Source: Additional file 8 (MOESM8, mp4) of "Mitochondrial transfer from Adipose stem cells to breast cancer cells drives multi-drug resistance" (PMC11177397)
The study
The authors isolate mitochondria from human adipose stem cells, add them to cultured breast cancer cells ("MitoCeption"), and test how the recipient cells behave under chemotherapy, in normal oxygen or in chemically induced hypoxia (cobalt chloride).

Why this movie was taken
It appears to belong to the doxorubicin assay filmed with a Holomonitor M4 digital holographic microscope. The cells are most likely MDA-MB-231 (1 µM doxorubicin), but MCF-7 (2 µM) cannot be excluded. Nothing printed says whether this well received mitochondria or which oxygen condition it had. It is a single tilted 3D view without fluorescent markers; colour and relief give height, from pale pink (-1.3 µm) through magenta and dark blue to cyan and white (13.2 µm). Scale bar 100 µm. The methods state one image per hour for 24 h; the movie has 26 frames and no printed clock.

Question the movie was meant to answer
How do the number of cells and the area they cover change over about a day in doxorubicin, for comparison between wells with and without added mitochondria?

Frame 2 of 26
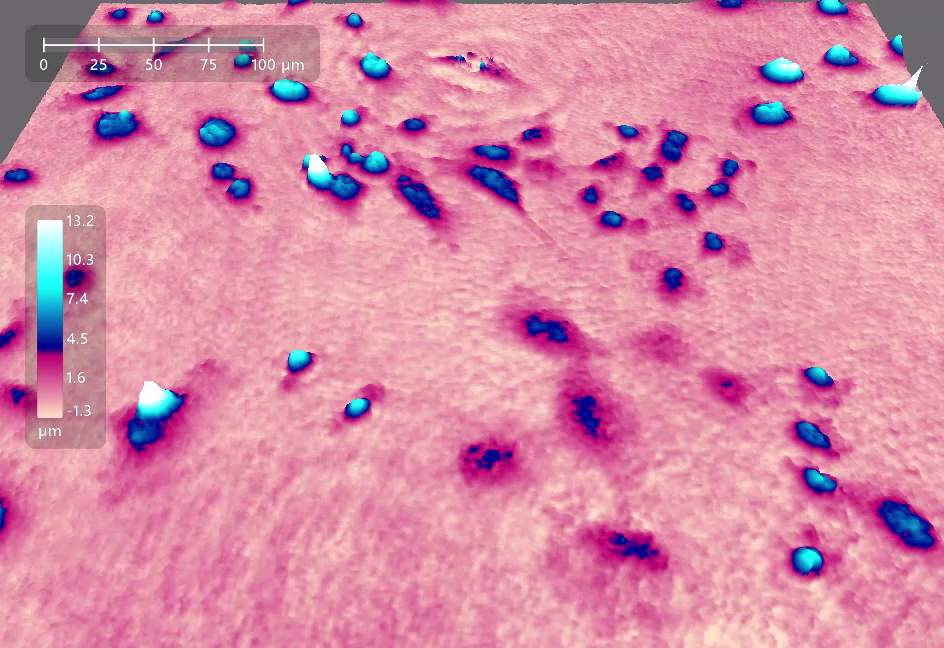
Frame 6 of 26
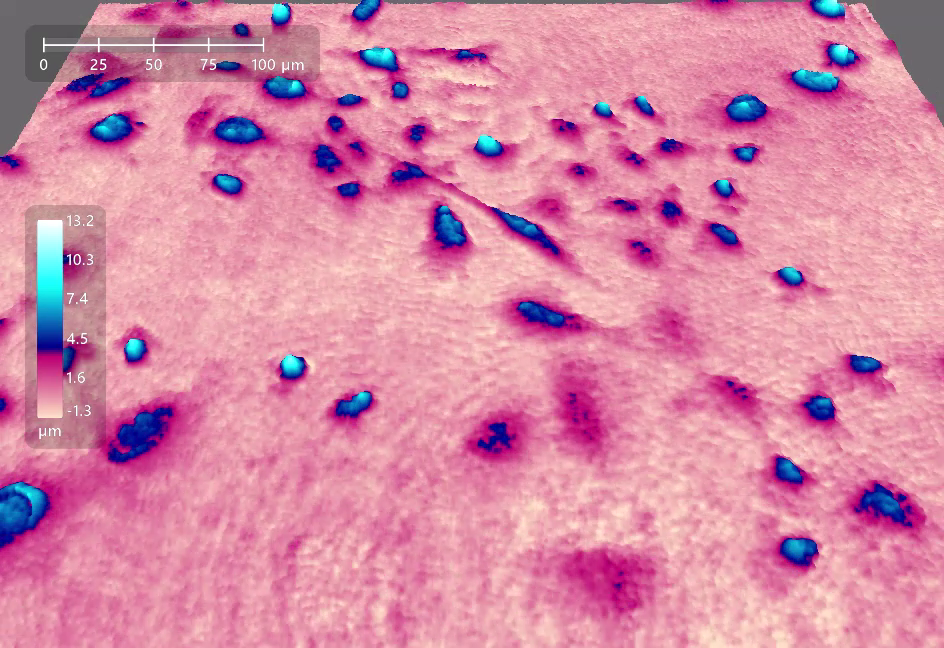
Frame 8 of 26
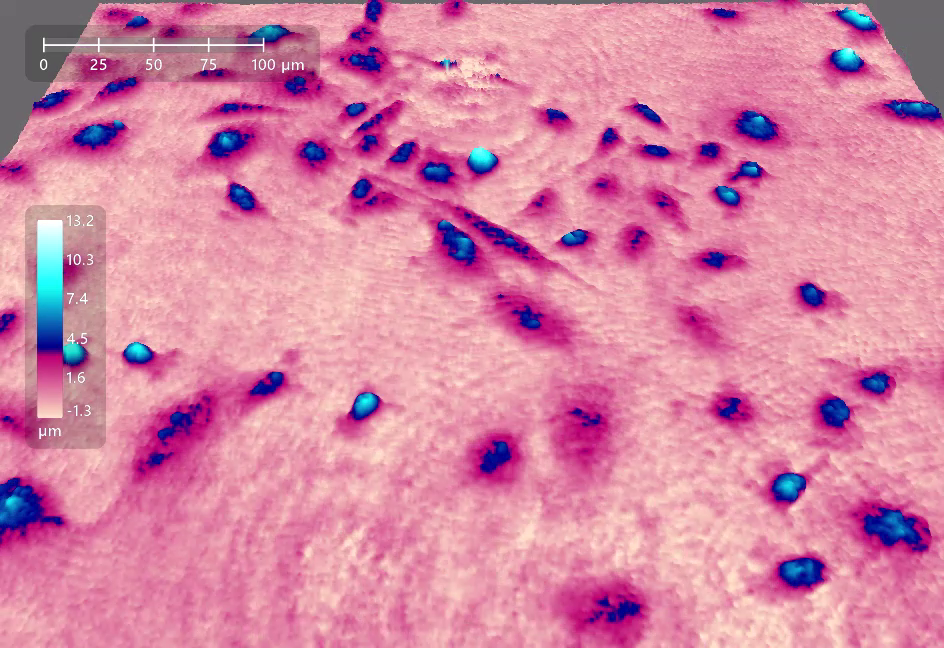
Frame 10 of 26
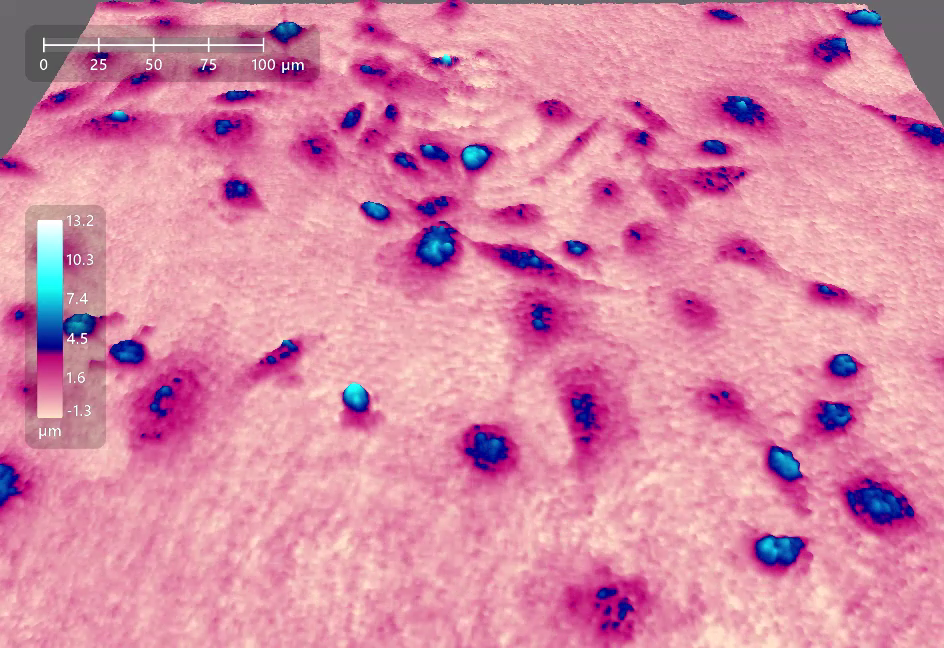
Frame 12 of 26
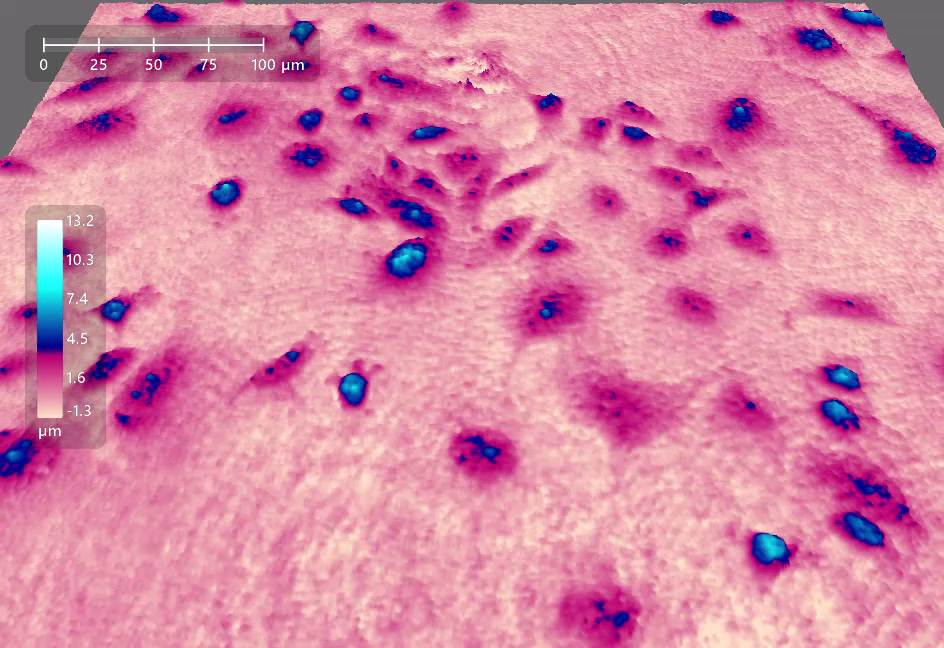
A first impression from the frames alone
One cell rounds for hours, spreads for most of the day, rounds to a sphere and respreads within an hour. Seen: the cell is compact and tall in frames 2-7, spreads at frame 8, becomes a small smooth sphere on a fine strand at frame 22, and is a single tapered cell at frame 23. A sphere in a doxorubicin assay would normally be scored as mitotic, dying or detached, yet this one recovers as one cell. Inference: a reversible surge in cortical tension or loss of adhesion, possibly triggered by leaving its neighbour. A mitosis that slips without division is the main rival. If common, single-time-point roundness or area would misjudge drug response.

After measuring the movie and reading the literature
One cancer cell balls up briefly, then respreads
In a breast cancer culture that the paper labels as doxorubicin-treated and without added mitochondria, one cell was a tall ball in a single picture and one intact, flattened cell in the next; its earlier compact-then-flat phase was shared by the whole culture, and why it rounded was not tested.

What cannot be settled comes first: there is no DNA, myosin, adhesion or death marker and no undrugged movie, so the cause of this rounding is untested.

The event itself is real, in one cell of one movie. A spread cell became a smooth tall ball in frame 22 and was again a single tapered cell in frame 23. Peak height went from 4.3 to 10.6 to 5.6 um, while the footprint shrank by about 30% and returned. Protrusions withdrew as height rose, which argues against a display error. The neighbours are the same in frames 21 to 23, with none missing and none added. It neither divided nor died by frame 26.

The first half of the lead needs recasting. The compact phase in frames 2-7 was not private to this cell. Detections taller than 6 um fell from 130 of 272 early to 83 of 593 late, and the same direction holds in all four movies. The paper's own curve shows confluence rising at roughly flat count. Settling after handling is the simplest reading, but drug-induced flattening is not excluded.

For frame 22 I lean, weakly, to a brief non-mitotic contraction or loss of adhesion. The ball lasted under two frame intervals, one body remained, and the cell respread along a strand that ran to the lamella of a large flat neighbour. Interphase cells can round in this way after induced de-adhesion and stay viable (PMC10165398).

Several results go against that lean. Apparent volume at frame 22 is 25-36% above neighbouring frames, and a test showed that the tilted view is not the reason, since the same cell when tall early on gave 0.83-0.94 of its flat value. Swelling in a failed mitosis could produce this. Equal scatter in a second cell (4220 to 5754 between consecutive frames) means it is not proof. Strands and guided respreading also belong to mitosis (PMC7614879), and slippage is published for this line and drug, though days later (PMC7215480). The proposed trigger, leaving the spindle, fits poorly in timing and direction.

Fig. 6c shows frame 1 of this movie as MDA-MB-231, normoxia, without mitochondria, matched by eye. Among 2,150 detections in frames 9-25 of four movies, the search gave 43 tall compact cells and one clean flat-ball-flat case, this one. Hourly sampling would miss short events. No link to drug or mitochondria, and no bias in the published counts, is shown.

The source paper does not report it. It is an isolated instance of known behaviour. Imaging every few minutes with an H2B label, in treated and untreated wells, would decide.

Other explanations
Failed mitosis (slippage, abortive entry or failed cytokinesis), about 37%. For: sphere looks mitotic; apparent volume peaks at frame 22; retraction fibres and guided respreading belong to mitosis too; slippage is published for doxorubicin-treated MDA-MB-231. Against: that work scores it from day 4 after 24 h at 100 nM, with arrested metaphases; here the sphere lasts under 2 h in the first day. Not testable without a DNA label.
Identity swap, about 5%. Against: unchanged inventory, overlapping position. For: the frame gap and the volume change leave it formally open.
Phase-unwrapping or display artefact, about 3%. Against: footprint shrinks and protrusions vanish as height rises, neighbours keep their heights. A local phase-height error could still inflate the volume.
Death-related rounding, about 5%. Against: respreads and persists to frame 26; no viability marker and no later frames.
Completed division with a lost daughter: under 1%; no second body, no halving.

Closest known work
Nearest: PMC10165398 (opened). Interphase HeLa cells round after partial de-adhesion via ROCK/myosin, leave retraction fibres, stay viable and can respread when replated. Same: viable, mitosis-like rounding. Differs: induced by Accutase, HeLa, no drug. Left as new: one apparently spontaneous instance, cause unknown, in a doxorubicin-treated MDA-MB-231 well.
PMC7614879 (opened): retraction fibres guide daughter respreading. Differs: true divisions, MCF10A.
PMC7215480 (opened) and PMC9960874 (opened): slippage in doxorubicin-treated MDA-MB-231. Same line and drug. Differs: days later, 100 nM, DNA-based scoring; no hour-scale shape recovery in the passages read.
PMC12203836 (opened): HoloMonitor M4 of MDA-MB-231, thickness inversely related to area; no rounding events in the passages read.
PMC6089916 (opened): mesenchymal and amoeboid modes by holography, HT1080 in collagen.
PMC8124300 (opened): doxorubicin G2/M arrest and multinucleation in MDA-MB-231.

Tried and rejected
Division: rejected, no second body or halving. Private early rounding: rejected, the trend is culture-wide in 4 of 4 movies. Identity swap: not favoured. Tilted view as cause of the frame-22 volume excess: tested and rejected, tall frames 2-7 gave 0.83-0.94 of flat. Strict volume conservation: not supported (25-36% excess). Neighbour-loss trigger: not supported. Repeats: one clean event only. Not attempted: absolute volume in cubic micrometres and migration speeds, because perspective scale at the cell is unknown.

